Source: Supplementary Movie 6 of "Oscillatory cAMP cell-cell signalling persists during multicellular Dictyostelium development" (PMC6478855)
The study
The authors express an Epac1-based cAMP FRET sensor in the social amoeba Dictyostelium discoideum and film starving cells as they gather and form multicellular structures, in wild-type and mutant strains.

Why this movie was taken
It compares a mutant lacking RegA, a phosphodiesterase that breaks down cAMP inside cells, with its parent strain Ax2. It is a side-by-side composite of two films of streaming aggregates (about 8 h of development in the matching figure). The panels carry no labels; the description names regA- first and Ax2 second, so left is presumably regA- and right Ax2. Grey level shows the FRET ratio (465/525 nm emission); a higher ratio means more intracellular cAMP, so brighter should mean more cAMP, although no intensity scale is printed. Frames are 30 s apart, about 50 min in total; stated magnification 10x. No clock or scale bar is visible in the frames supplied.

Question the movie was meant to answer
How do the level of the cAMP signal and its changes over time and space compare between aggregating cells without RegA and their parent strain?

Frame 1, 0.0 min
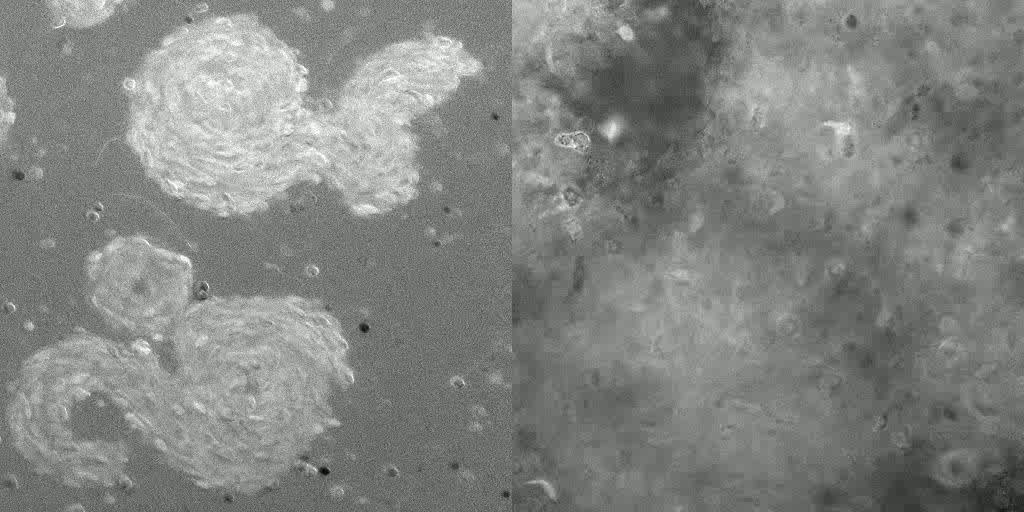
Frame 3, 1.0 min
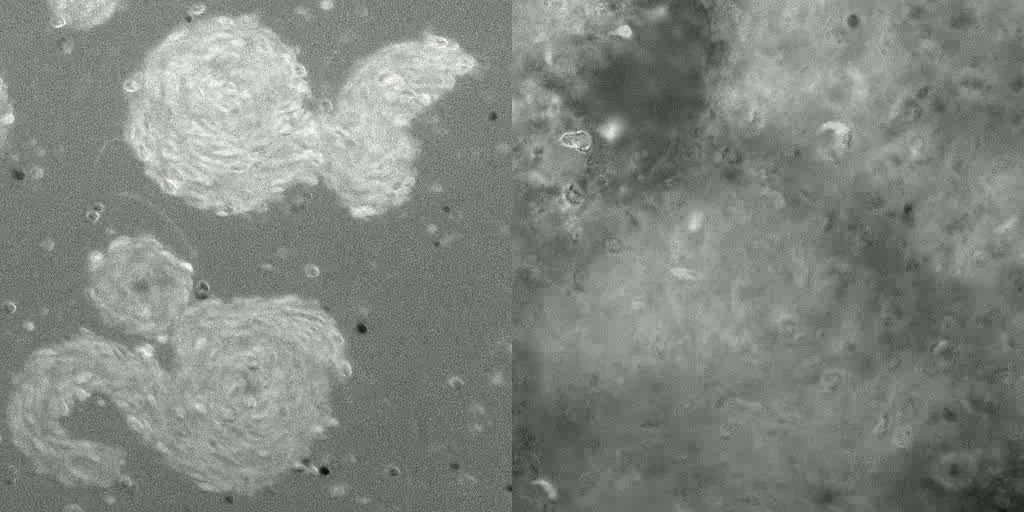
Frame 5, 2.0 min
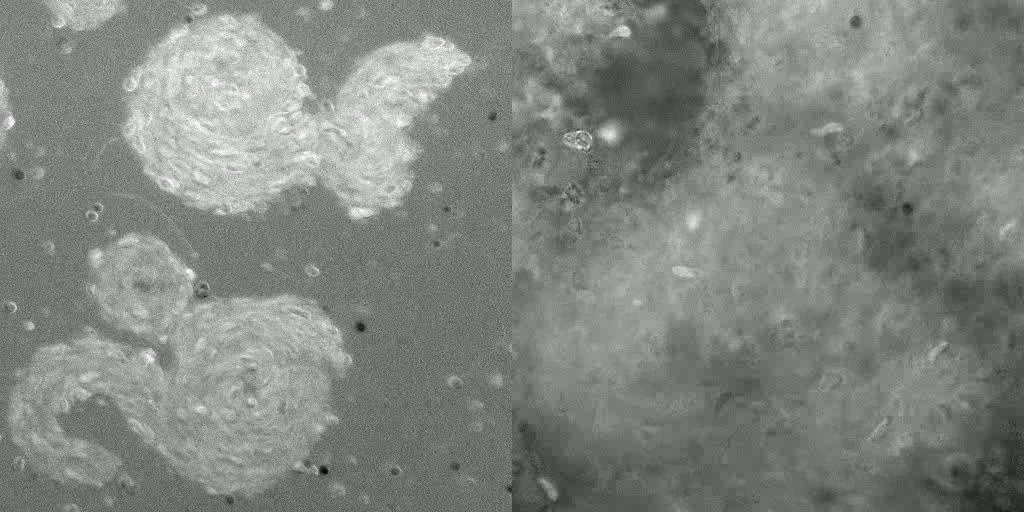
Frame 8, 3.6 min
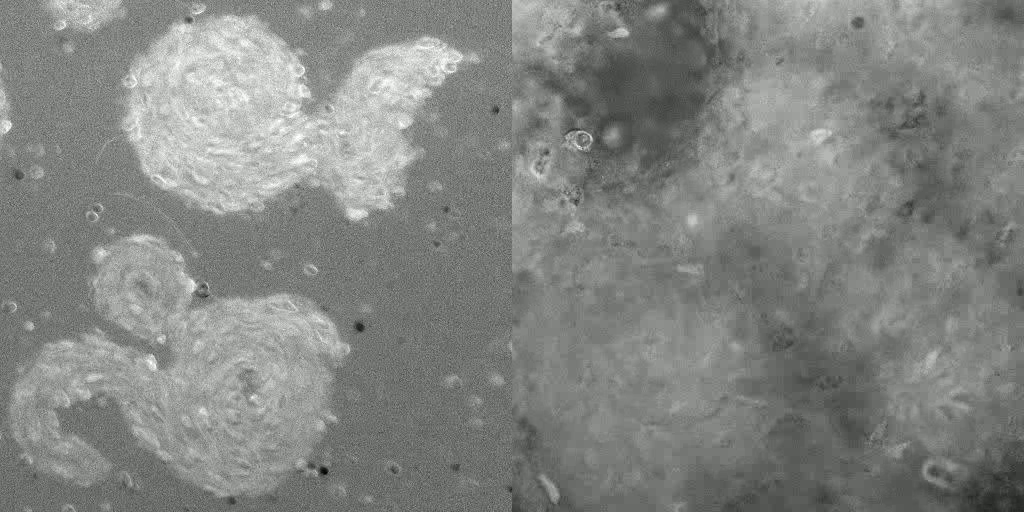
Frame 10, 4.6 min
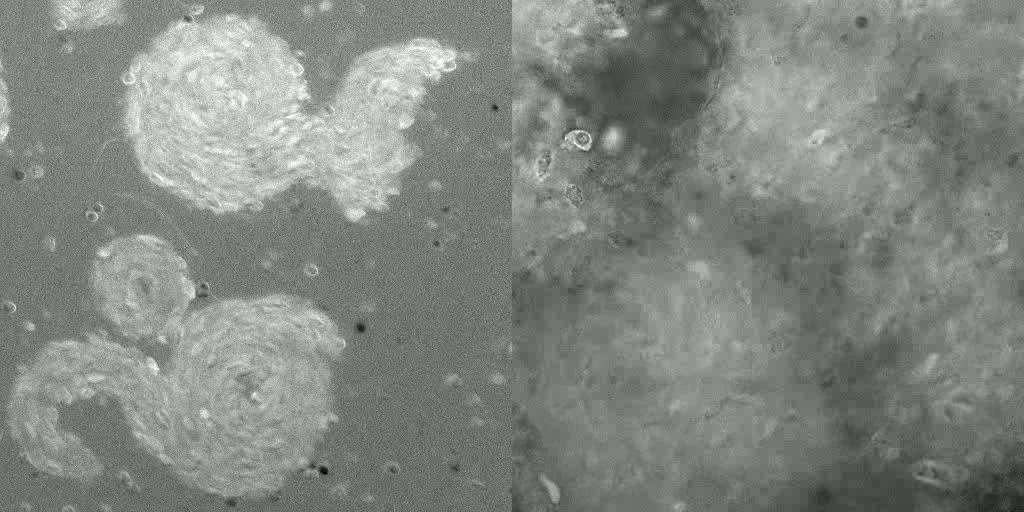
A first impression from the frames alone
Wave arms multiply and the local period falls as regA- mounds consolidate. The notes measured one- or two-lobed ripples of about 3.6 to 4.4 min becoming mainly three-lobed at 2.8 to 3 min, early in the upper mound and later in the lower. Multi-armed spirals usually need a short refractory period or several same-handed cores. Inference: shallow cAMP peaks without RegA may cause weaker adaptation and faster recovery, letting more arms fit. Stage and mound geometry are rival causes.

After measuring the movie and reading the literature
Mutant mounds drift towards faster, three-armed cAMP spirals
In one of two slime-mould mounds lacking the cAMP-degrading enzyme RegA, a two-armed rotating cAMP wave clearly becomes mainly three-armed while the time between waves falls from about 3.6 to 2.9 minutes; the second mound shows this only in part, and similar changes are already known in mounds of other strains.

The decisive tests for a RegA effect, matched Ax2 mounds and a measured recovery time, cannot be run with this paper's movies. What can be tested is whether arms multiply and waves quicken, and that holds clearly in 1 of 2 mounds.

Starving Dictyostelium cells signal with rotating cAMP waves. Unwrapping both mounds by angle shows bands sweeping round the ring. Cells turn the other way, so the bands are not moving texture, and a background ring shows nothing coherent.

In the lower mound the wave begins two-armed (m=2 about 5 times shuffled frames, m=3 within noise). From about 25 min the three-armed mode leads, with two-armed intervals. A constant three-armed wave in the same noise never looked this two-armed (0 of 200 draws), and the period falls from 3.6 to about 2.8 min before lengthening to 3.1.

The upper mound agrees only in part. Its phase winding rises from 1 to 3, then returns to 2. But early windings overlap the shuffled-frame null, the share of three-armed power is the same early and later (0.40 and 0.38), and its first 12 min contain both 4.05 and 2.44 min waves. Slow waves are lost; a simple arm-by-arm gain is not shown.

The RegA explanation is not supported. In Movie 2, probably Ax2, the period falls from 3.9 to 2.5 min with one arm for about an hour, so quickening needs neither RegA loss nor extra arms. Arms also multiply in tgrB1-/tgrC1- mounds, and PMC10027319 describes one to three arms with 10.1 min rotation and 3.3 min wave period, close to the roughly 9 min implied here. In favour of RegA, Movies 2 and 8 never showed a lasting three-armed wave, but neither is a size- and age-matched control, and most Movie 8 mounds had little winding at all. The sensor may also be nearly saturated in regA-.

Fig. 3c already plots the quickening at one spot in the upper mound without comment, and the text gives the short period; I found no arm number for regA-.

Seen: a two- to three-arm change with shorter period in one mound, and a partial counterpart in the other. Untested: the cause. What remains new is that period and arm number changed together, whereas in PMC10027319 the period stayed constant. Best reading: a known developmental change in wave geometry, seen in another mutant.

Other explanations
1) Loss of RegA weakens adaptation and shortens recovery so that more arms fit (about 10%). The tests it needs cannot be run here: refractory time, and matched Ax2 mounds. For: shorter period than the Ax2 panel (about 3 vs 4.3-4.9 min); Movies 2 and 8 showed no lasting three-armed wave. Against: genotype is constant while arms change; tgrB1-/tgrC1- mounds also gain arms; period shortens without arm gain in Movie 2; near-saturation of the sensor means shallow peaks are not established.
2) Signal-to-noise or centring artefact (about 10%). Excluded for the lower mound by the steady-three-arm test, 0 of 200. For the upper mound it may explain much of the apparent gain, since mode power and winding disagree.
3) Incoming streams or the small mound donate same-handed spirals (about 5%). The small mound has winding about -1, the same sign as the lower mound, but this fades by frame 24, well before the gain near frames 40-48; not shown.
4) Advection or rotating shape: rejected by counter-rotation. Cell rotation changes the apparent period by only about 10% (inference).

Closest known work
PMC10027319 (opened): nearest. Same: transition from one to three arms in a Dictyostelium aggregate, intermediate mixture of slow and fast waves, nearly the same rotation and wave period. Differs: Flamindo2 reporter cells, no mention of regA found in the passages returned; slower; period unchanged. It cites Siegert and Weijer 1995 for multi-armed spirals in aggregates. Left as new: two- to three-arm change in 1 regA- mound, with the period shortening together.
PMC6478855 (source, opened): arm gain 1 -> 2 -> 4-5 in tgrB1-/tgrC1-; short period in regA-.
PMC6345914 (opened): rotational cAMP waves in loose mounds; no arm counts found in the passages read.
PMC3732196 (abstract only): arm number of spirals in a neuron model depends on excitability diversity and forcing.
From memory, not opened, a lead only: Vasiev, Siegert and Weijer 1997 on arm number and refractoriness.

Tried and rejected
Distance-transform centre for the upper mound jumped when the mound touched the frame edge; replaced by a hand-set linear path. Small mound as arm donor: same sign, wrong timing. The wide-band period check that crashed in checks was rerun; it keeps the lower mound's fall but shows the upper mound's start as two coexisting periods. Steady three-arm undercounting was rejected for the lower mound (0 of 200); for the upper mound the same statistic is low both early (0.40) and late (0.38), so it gives no support for a gain. Movies 3 and 5 not used.

